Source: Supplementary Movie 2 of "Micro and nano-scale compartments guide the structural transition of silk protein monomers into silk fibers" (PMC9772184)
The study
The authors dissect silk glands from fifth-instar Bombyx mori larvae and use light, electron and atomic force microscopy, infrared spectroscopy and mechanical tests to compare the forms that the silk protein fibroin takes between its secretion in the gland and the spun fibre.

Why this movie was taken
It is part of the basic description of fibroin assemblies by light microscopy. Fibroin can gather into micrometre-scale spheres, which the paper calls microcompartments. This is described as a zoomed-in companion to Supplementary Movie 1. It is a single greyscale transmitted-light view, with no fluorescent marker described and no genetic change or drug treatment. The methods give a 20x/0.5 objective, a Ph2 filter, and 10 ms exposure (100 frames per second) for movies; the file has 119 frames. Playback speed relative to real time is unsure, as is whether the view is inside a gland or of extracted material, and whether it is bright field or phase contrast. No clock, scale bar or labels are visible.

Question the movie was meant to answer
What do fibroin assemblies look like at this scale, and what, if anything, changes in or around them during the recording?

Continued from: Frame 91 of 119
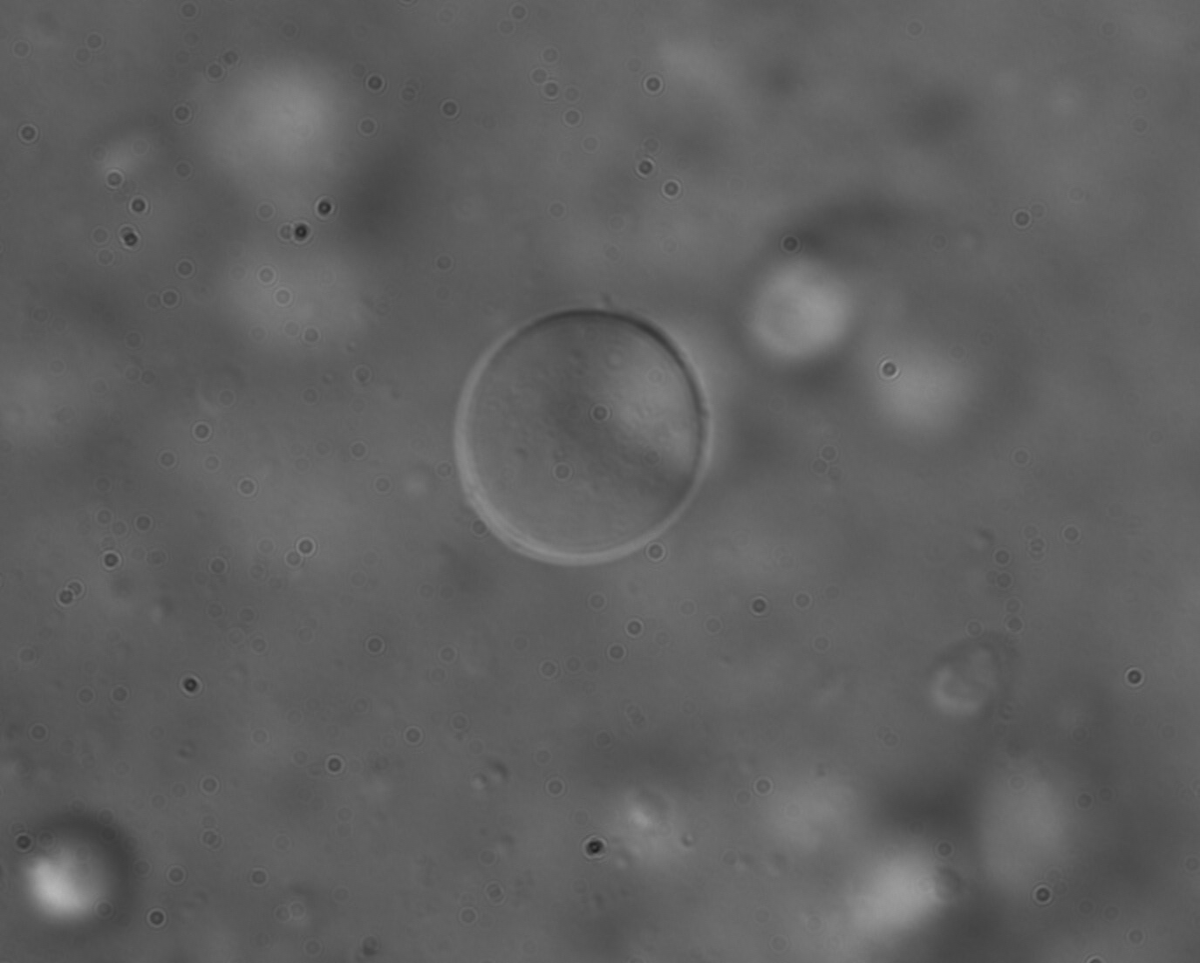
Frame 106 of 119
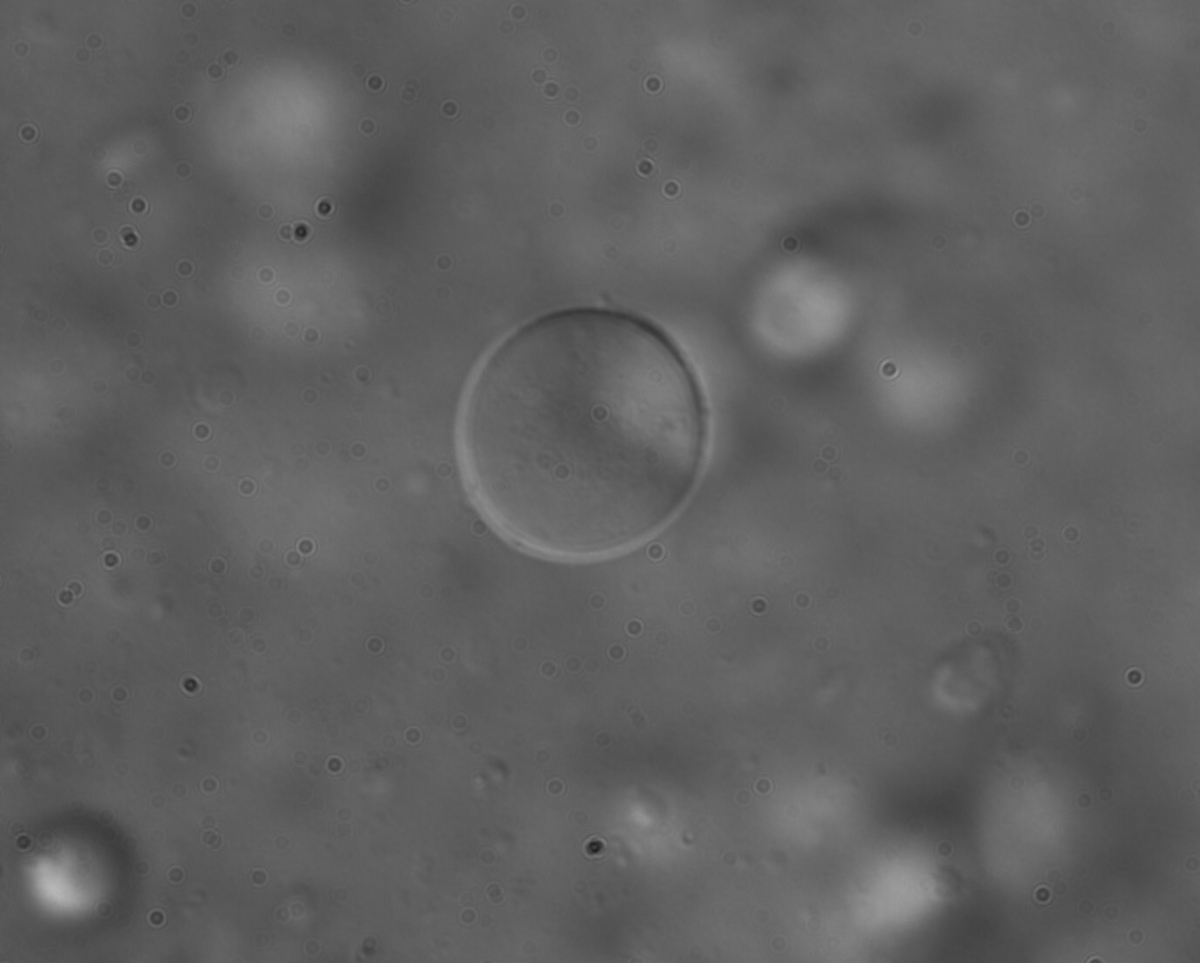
The fibroin assembly keeps its steady state: granules still wander inside it, and its outline neither swells nor deforms. The ring-like granule stays in view, now moving sideways, at nearly the same distance from the boundary, toward the middle of the upper half. It fades late in the interval and is only faintly visible in the current frame, as expected if it is leaving the focal depth. In the lower half, a granule beside the dust ring is visible in most frames, sharp by turns and edging away from the ring, while specks in the brighter patch sharpen and fade.

The two granules show the same behaviour in separate parts of the assembly: slow wandering, changing focus and no attachment. A few such bodies diffusing through a shallow focal depth would explain much of the flicker seen so far, without any granule forming or dissolving. Granules do not visibly become scarcer, clump or pile up at the rim, so there is no sign of dissolution or progressive sticking. Mobile granules still suggest a fluid phase, but a shell around dilute contents remains a guess.

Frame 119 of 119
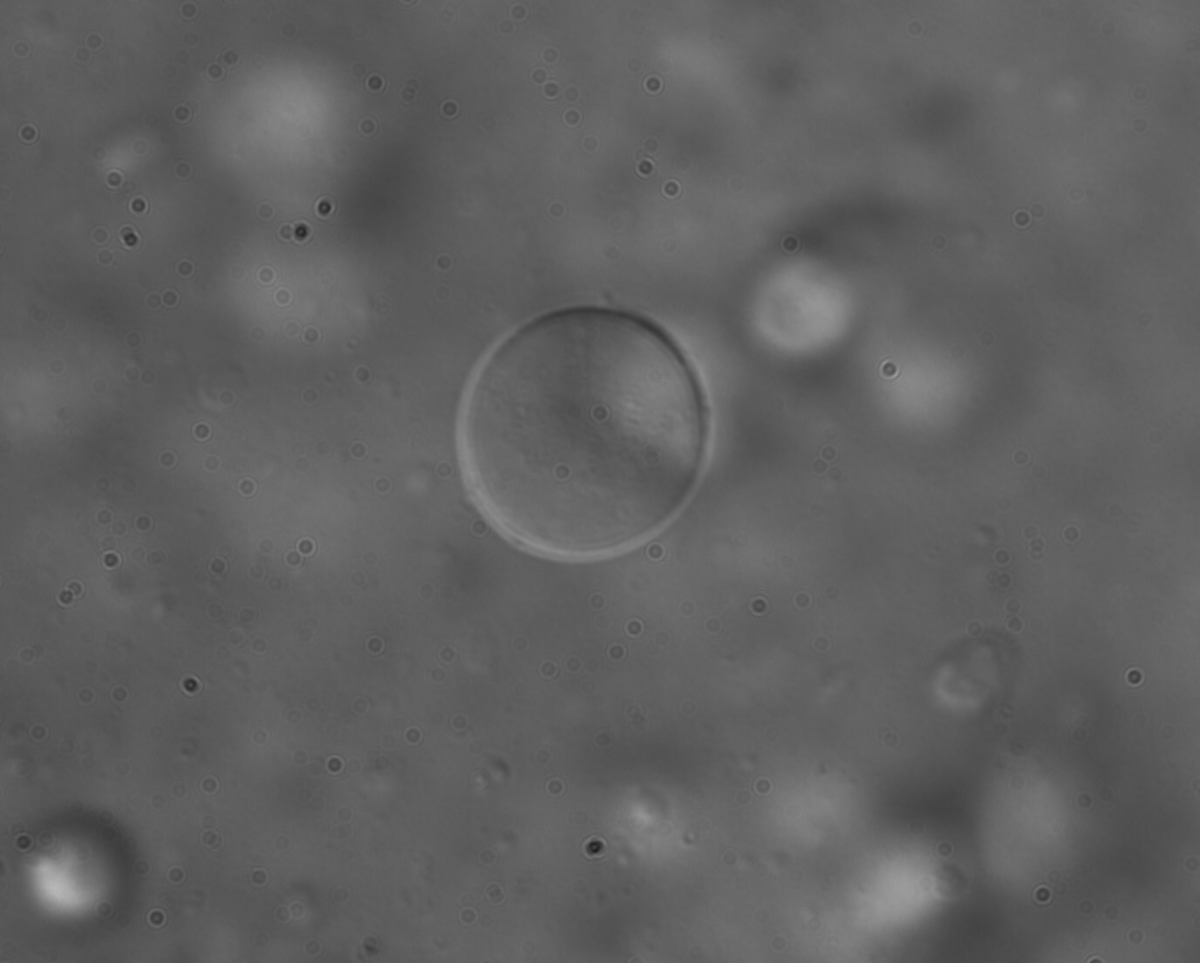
The fibroin assembly ends the recording as it began, as a stable sphere with restless granules. The granule near the lower dust ring blurs and sharpens, is clear once more just before the end and then fades again in the last frame. The ring-like one in the upper half is now faint, and small specks in the brighter patch change within a few frames. The bump on the upper rim keeps its place on the boundary, and the neighbouring bodies continue their slow shared drift with the sphere.

Although the timing is unsure, this motion sets a rough limit on viscosity. Other work measured about 1,900 Pa·s for a typical sample of native silk at slow shear, roughly two million times water (PMC5133813). In it, a half-micrometre particle would diffuse only about a nanometre in a second and tens of nanometres in minutes, too little to see here. The granules therefore probably move in something much thinner than stored silk, most likely the contents of the sphere.

The movie thus shows a persistent compartment, but not whether a protein shell or interfacial tension maintains it. No fusion, bursting or fibre formation is seen; about 1.2 s at 100 frames per second would be too short to exclude them.

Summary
Silk gland cells secrete fibroin, which other work shows is stored as a concentrated, mostly unordered solution until acidification, ion changes, water loss and shear turn it into fibre. Here one large sphere, probably a microcompartment, keeps a smooth, round boundary of steady diameter from frame 1 to 119, about 1.2 s if frames are 10 ms apart. Most granules within its outline appear, shift and fade within a few frames, and two larger ones persist or keep returning while their focus changes. One can be followed from about frame 13, beneath the upper rim, until it fades after about frame 105. It moves inward from about 8% to 16% of the sphere's diameter away from the boundary, and its mean squared displacement grows roughly in proportion to time. This is Brownian motion, so the granules are most likely suspended inside, in fluid much thinner than stored silk (about 1,900 Pa·s in one typical sample, PMC5133813).

The sphere and surrounding bodies drift together by about 5% of the sphere's diameter, while the sharp rings stay fixed, as dust on the optics would. Similar displacement of bodies in and out of focus suggests slow bulk flow or stage drift rather than independent movement. I see no fusion, rupture or fibre formation.

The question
The movie answers this partly. It shows fibroin assemblies as rounded bodies at several depths, one sharply outlined with faint, mobile granules. What changes is the position and focus of the granules, plus the shared drift. Shape, diameter and the bumps on the rim persist, with no visible rotation. The authors' caption calls this the formation of colloidosomal compartments, meaning capsules walled by packed particles, but the sphere is complete in the first frame and no particle is seen joining its wall.

The movie cannot tell a shell from a droplet interface, because this is a projection with gradient-like contrast. It gives no absolute size or protein identity. Its probable duration is too short to establish long-term stability or exclude slow fusion and gelling. In the companion Supplementary Movie 1, spheres also shimmer inside, and two that touch remain separate to the end.

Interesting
Granule shimmer stops at the sphere's outline and fades toward the rim, with almost none in the medium just outside. This could mean protein clusters in a dilute lumen; related work describes native compartments as granular and links this to early self-assembly (PMC10324394). I am sure of the motion and fairly sure it is inside, but unsure what the granules are. Fast confocal imaging with labelled fibroin, or tracer particles tracked after drift correction with a known scale and clock, would identify them and measure viscosity.

The bump on the upper rim travels with the sphere and keeps its place on the boundary, while a granule near it wanders away. It may be adhering protein on a stiff or viscous skin, but a quiet droplet would look the same. Confidence in a skin is low; micropipette aspiration, or bleaching labelled fibroin at the rim and following its recovery, could test it.

An irregular, crescent-edged body lies among the rounded ones and keeps its form throughout. It might be a collapsed or partly solid assembly, though defocus or overlap could explain it. Confidence is low; a focus series, osmotic shock and infrared or β-sheet-sensitive dye imaging would help distinguish these.

